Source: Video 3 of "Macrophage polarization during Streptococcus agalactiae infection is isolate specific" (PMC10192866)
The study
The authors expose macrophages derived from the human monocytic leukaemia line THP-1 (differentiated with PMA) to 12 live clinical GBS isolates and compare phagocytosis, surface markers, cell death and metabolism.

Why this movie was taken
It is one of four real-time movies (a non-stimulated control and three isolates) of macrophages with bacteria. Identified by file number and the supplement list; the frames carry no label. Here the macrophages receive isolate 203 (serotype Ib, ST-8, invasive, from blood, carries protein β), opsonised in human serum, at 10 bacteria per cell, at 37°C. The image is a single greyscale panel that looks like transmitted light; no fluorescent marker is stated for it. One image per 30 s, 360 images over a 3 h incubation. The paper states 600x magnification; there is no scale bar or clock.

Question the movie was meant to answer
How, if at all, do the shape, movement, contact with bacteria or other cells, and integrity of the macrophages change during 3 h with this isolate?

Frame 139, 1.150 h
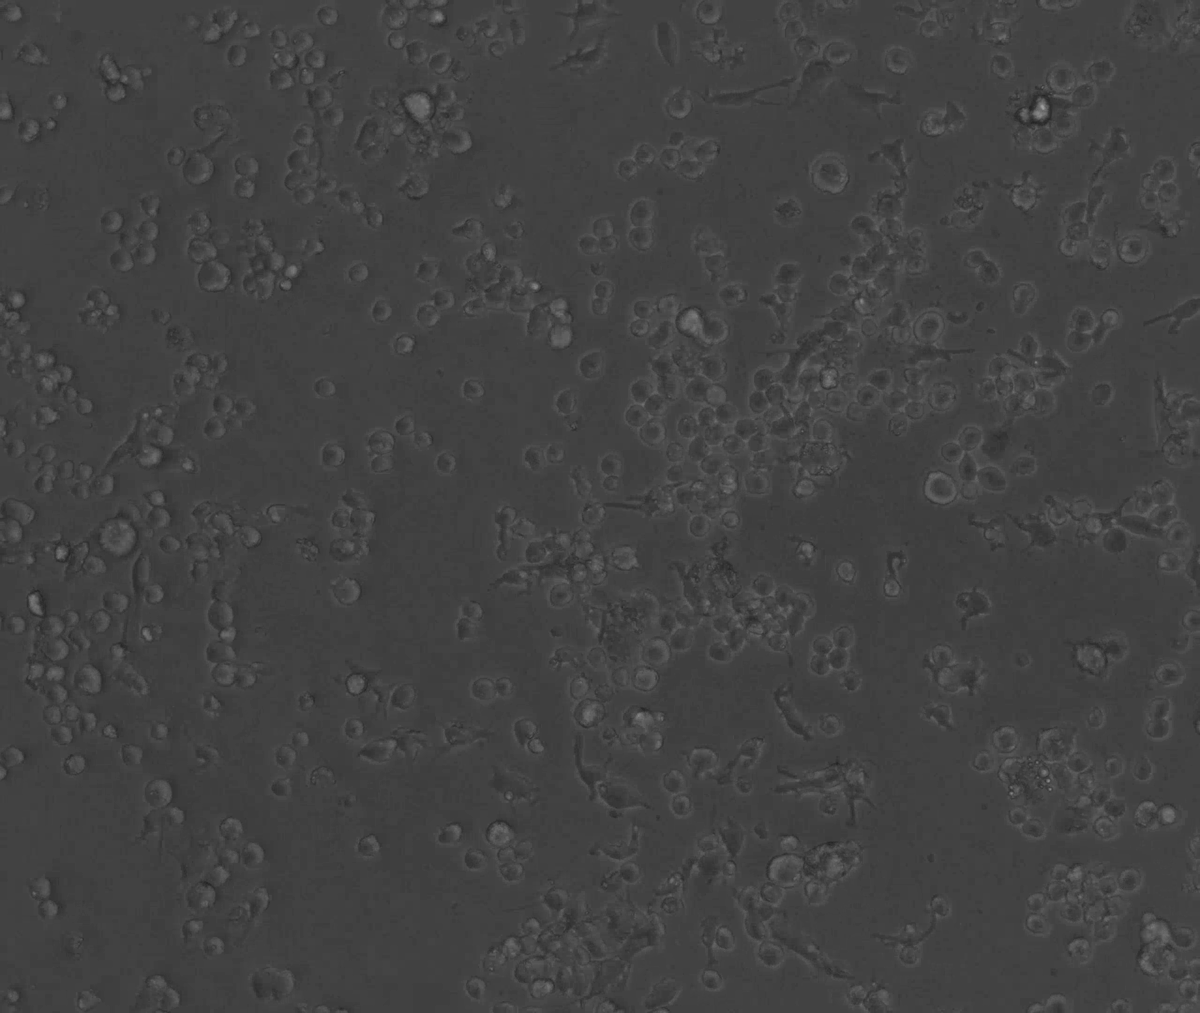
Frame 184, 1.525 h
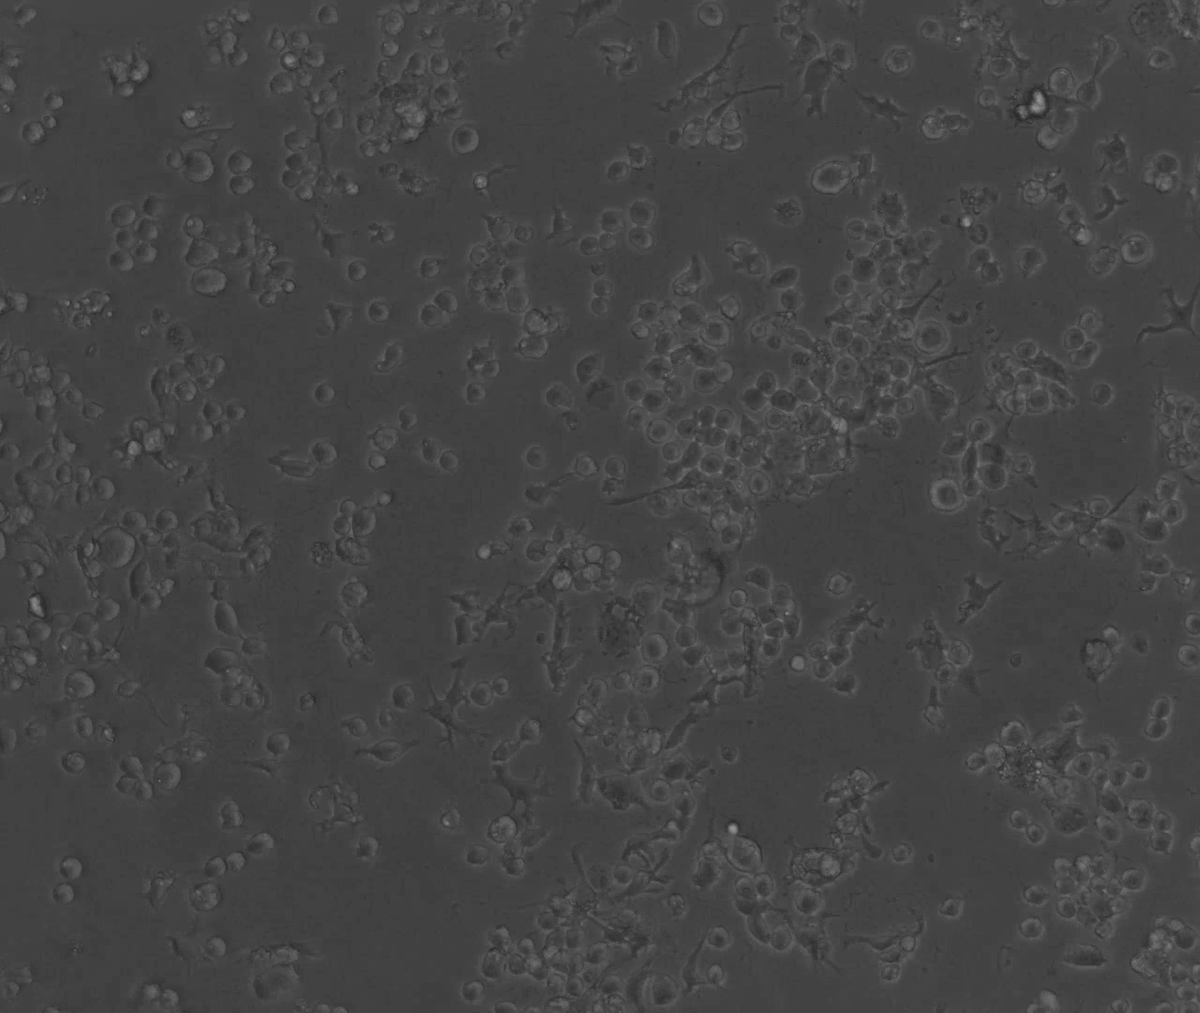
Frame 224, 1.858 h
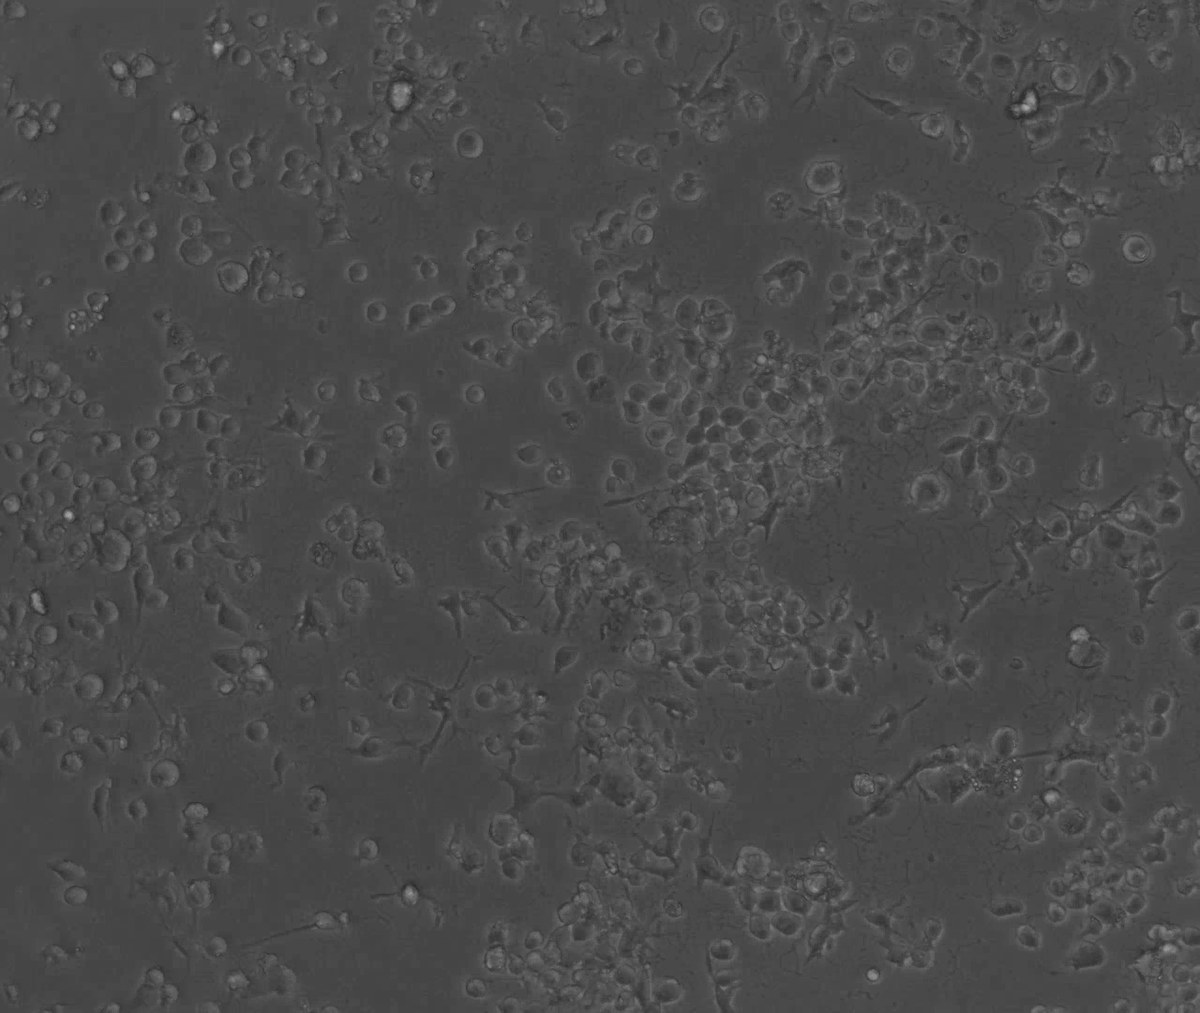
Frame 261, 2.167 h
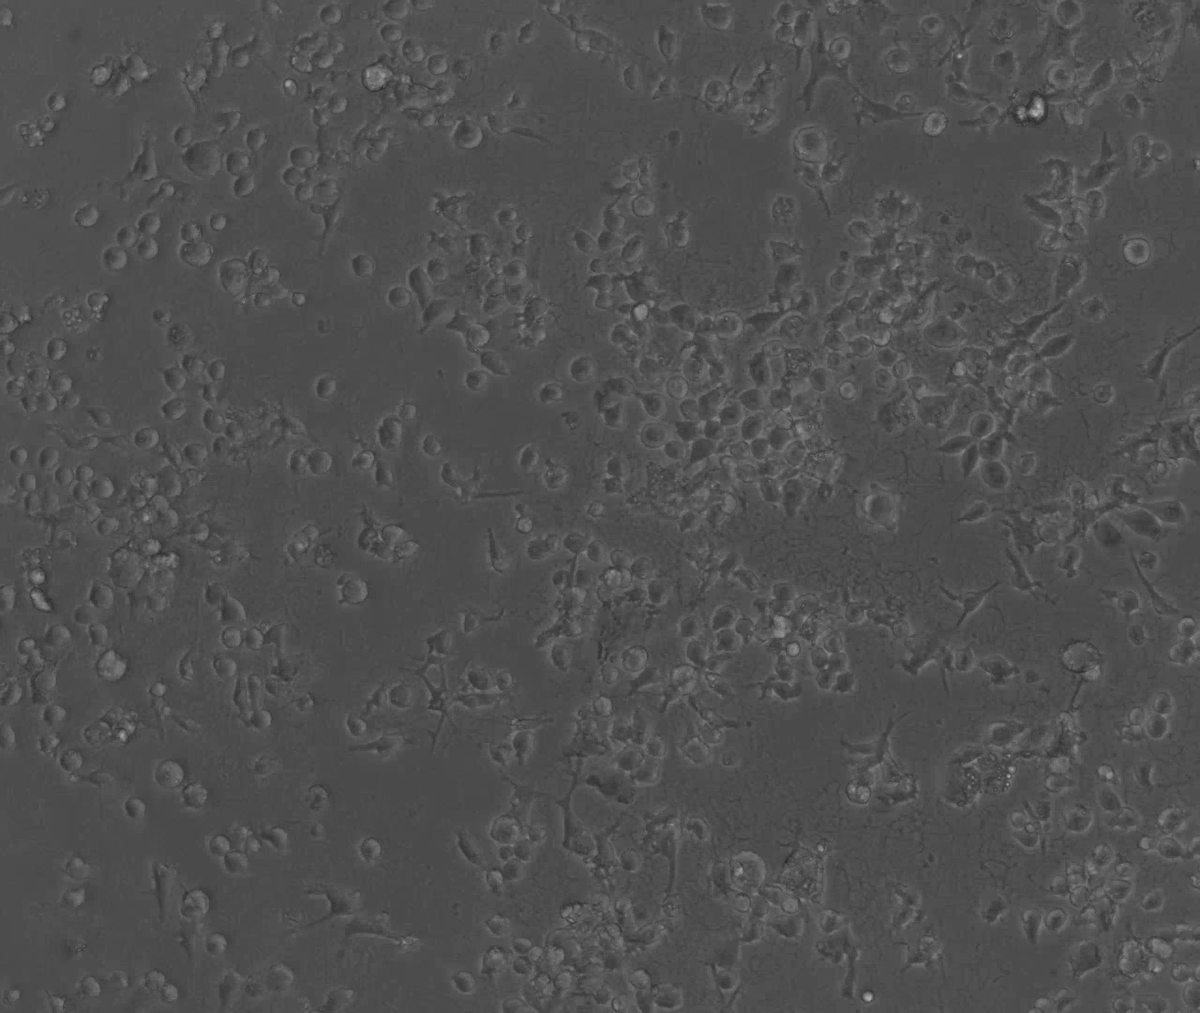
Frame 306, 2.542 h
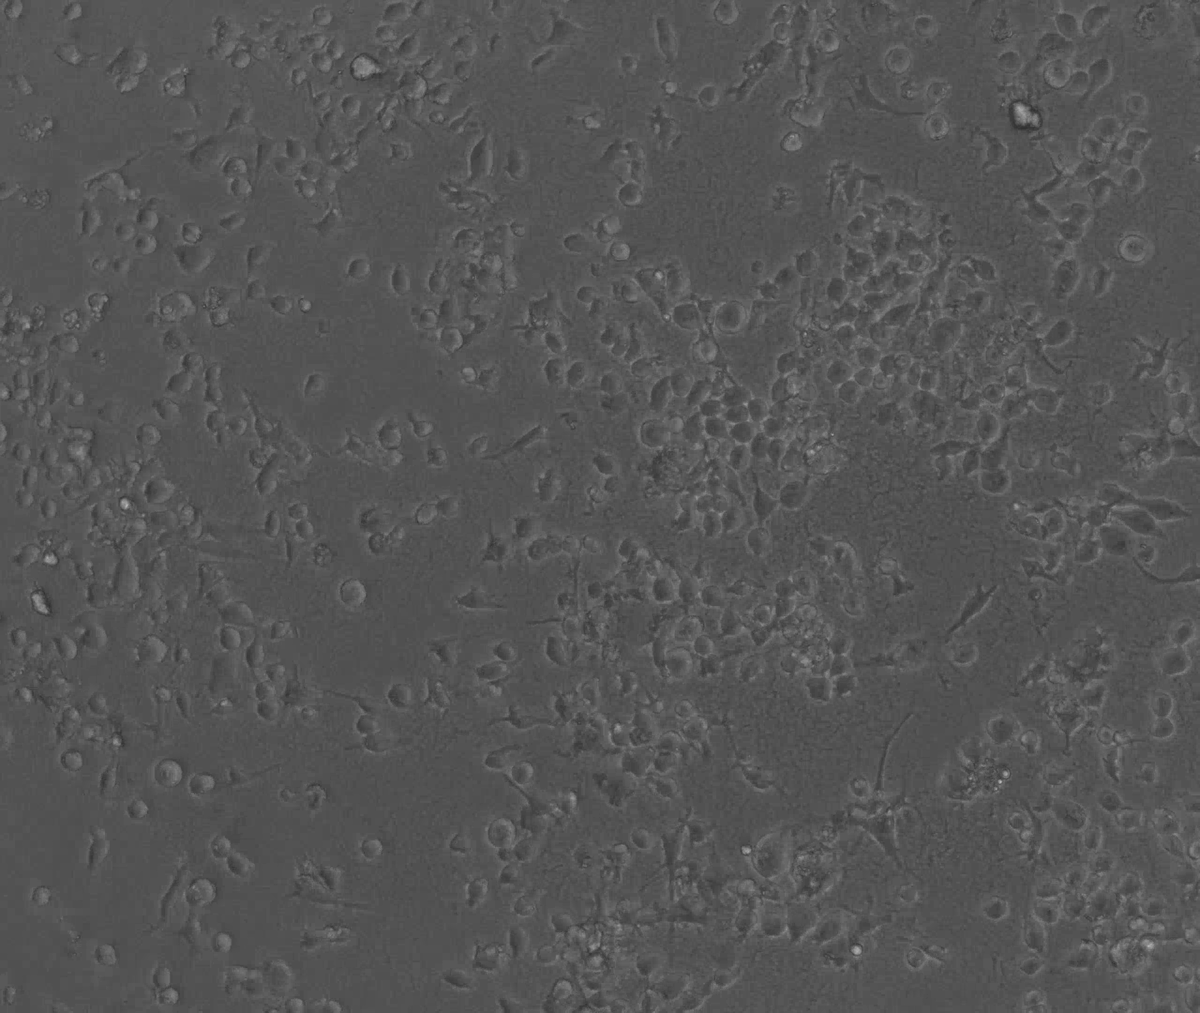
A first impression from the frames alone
A second oversized granular disc appears briefly, then gives way to a flat granular patch like the one at the start. Seen: a large, round, granular disc, clearly broader than its neighbours, is present at about 1.53 to 1.71 h. It is no longer distinct by about 1.8 h, when a granular patch lies in that area. A similar oversized cell is present at 0 to 0.08 h beside the lower cluster and becomes a flat granular patch by about 0.17 h. The notes treat only the first. Established: macrophages can swell and flatten into ghosts during pyroptosis or oncosis, and can also spread into discs on a surface, for example during frustrated phagocytosis. In other work, GBS haemolysin can damage macrophages and activate inflammasomes. Inference: if both discs are the same kind of event, scattered lytic or ballooning deaths may be missed because they leave flat remnants rather than bright bodies. Reversible spreading, or neighbours covering the disc, is equally possible. The first event began too early to credit easily to bacteria.

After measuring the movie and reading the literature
One large roaming macrophage, not two dying discs
The brief 'second giant disc' is one large granular macrophage that crawls and changes shape for over an hour, and one large cell in the bacteria-free control also switches between disc and flat patch, so this disc is not evidence that bacteria burst cells.

What could not be tested comes first. There is no viability dye or nuclear marker, and the automatic count of large cells missed an obvious giant, so I claim neither frequency nor cause.

The reader saw a large granular disc at 1.53-1.71 h that seemed to turn into a flat patch, and asked whether two such discs were missed lytic deaths. The disc is real: about 51 by 60-66 px at frames 193-196, against ordinary cells of about 18-20 px. Its sudden coming and going reflects sparse sampling.

Followed densely, this one disc is a crawling macrophage. A granular body near the first disc's site rounds up at frames 110-114, rises at 124-136 without a break, grows a dark curved edge by 156-178 and is the disc at 184. It then moves right, turns and travels up-left to the underside of the central cluster. At 203-250 it is still distinct, with shifting granules and a smooth crescent-shaped edge. A ghost would not do this. After about 254 its fate is unknown.

The dark flat patch nearby is a different cell. It was already large at frame 1, faded over the first 20-30 min and stayed put. It may be dead; about even odds. Cross-correlation separates the two only partly: their ranges overlap.

Whether the first disc is the same cell is inferred. Its dome faded gradually over 12 min while a granular mass persisted. A neighbour climbing over a collapsed cell is possible. Either way it began at the start of filming, so bacteria are a poor explanation.

In the bacteria-free control, one of two large cells followed goes from disc (30-48) to flatter patch (65-105), disc again (120-275) and patch (285-340) in closely spaced frames. The other stays smooth for 3 h. Bacteria are therefore not needed for the change, although equal frequency is untested. Large cells in Videos 2 and 4 also change, and some may be dying.

The paper reports migration and engulfment with all isolates, and rupture with Ia but not Ib. Yet its LDH plot shows about 40% release for this Ib isolate, a follow-up reports early caspase-1 activity for Ia and Ib, and GBS pigment can cause pyroptosis. Lysis may well occur in these cultures; this disc does not show it. Size variation in PMA-treated THP-1 cells is known. The finding is ordinary.

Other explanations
(a) The frame-184 disc is a lytic or ballooning death (pyroptosis/oncosis): about 4%. For: GBS pigment can kill THP-1 macrophages through caspase-1 (PMC4403049), and this isolate gave about 40% LDH release (Figure 4A). Against: it moves and reshapes for 66 further frames and leaves no fixed ghost.
(b) The first disc collapsed at frames 16-25 and a granular neighbour covered or engulfed it: about 25-30%, first disc only. For: fading dome, faint skirt, bright dot, a granular crescent entering from below. Against: fading is gradual and a granular body stays in place. If true, it began with the first minutes of the film.
(c) Several overlapping cells: about 6%. A small granular cell sits beside the disc at 184-199 but is resolved separately, and frames 120-140 show one connected body.
(d) Focus, light or compression artefact: under 3%; neighbours stay sharp.
(e) The stationary patch at (622,626) is a dead remnant: about 50%, unsettled. This would be a flat remnant of the kind the reader proposed, but its cell was already large and granular at frame 1. A flat, fixed live cell is the alternative.
(f) Other large cells in infected movies are dying: plausible and untested; in Video 4 one (about (1050,840)) fades, reappears at frame 270 and fades again by 300-361, and in Video 2 large round cells become lobed and bright at about 160-220.

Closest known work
Nearest: PMC10192866 (opened, source): same movies; reports migration, shape change and engulfment in general; does not describe a giant cell cycling between disc and patch, or its presence in the control. What is left as new is only that single-cell detail.
PMC7554939 (opened by search terms): review of live imaging of osteoclast and macrophage multinucleation, with migrating cells that collide, detach and extend processes; similar behaviour, other cells, no GBS; I cannot show that our cell is multinucleate.
PMC9817155 (opened): PMA-treated THP-1 cells gain size and granularity, with size heterogeneity after 48 h and stellate or spindle shapes; fixed cells and flow cytometry, no shape cycling.
PMC13128655 (opened by search terms): same group; Ia and Ib isolates cause early IL-1beta, IL-18 and caspase-1 activity; population assays, supports lysis in Ib cultures but not for this disc.
PMC4403049 (opened by search terms): GBS pigment kills THP-1 macrophages by caspase-1-dependent pyroptosis; concerns the rival.
PMC6815039 (abstract only): live imaging of THP-1 lysis by corynebacteria; an example of the rival.

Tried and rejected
Hough counts of oversized cells in four movies: failed the positive control; no frequency claim. Cross-correlation as a live-versus-ghost test: ranges overlap and the tracker failed at 169-205, so it is supporting evidence only; stillness does not prove death. Texture fade of the first dome: cannot separate flattening from collapse. Focus or splice artefact: rejected. Searches on giant cells, fusion and shape cycling returned no paper showing exactly this cycle; the novelty call rests on macrophage spreading and migration being established and stated in the source paper.

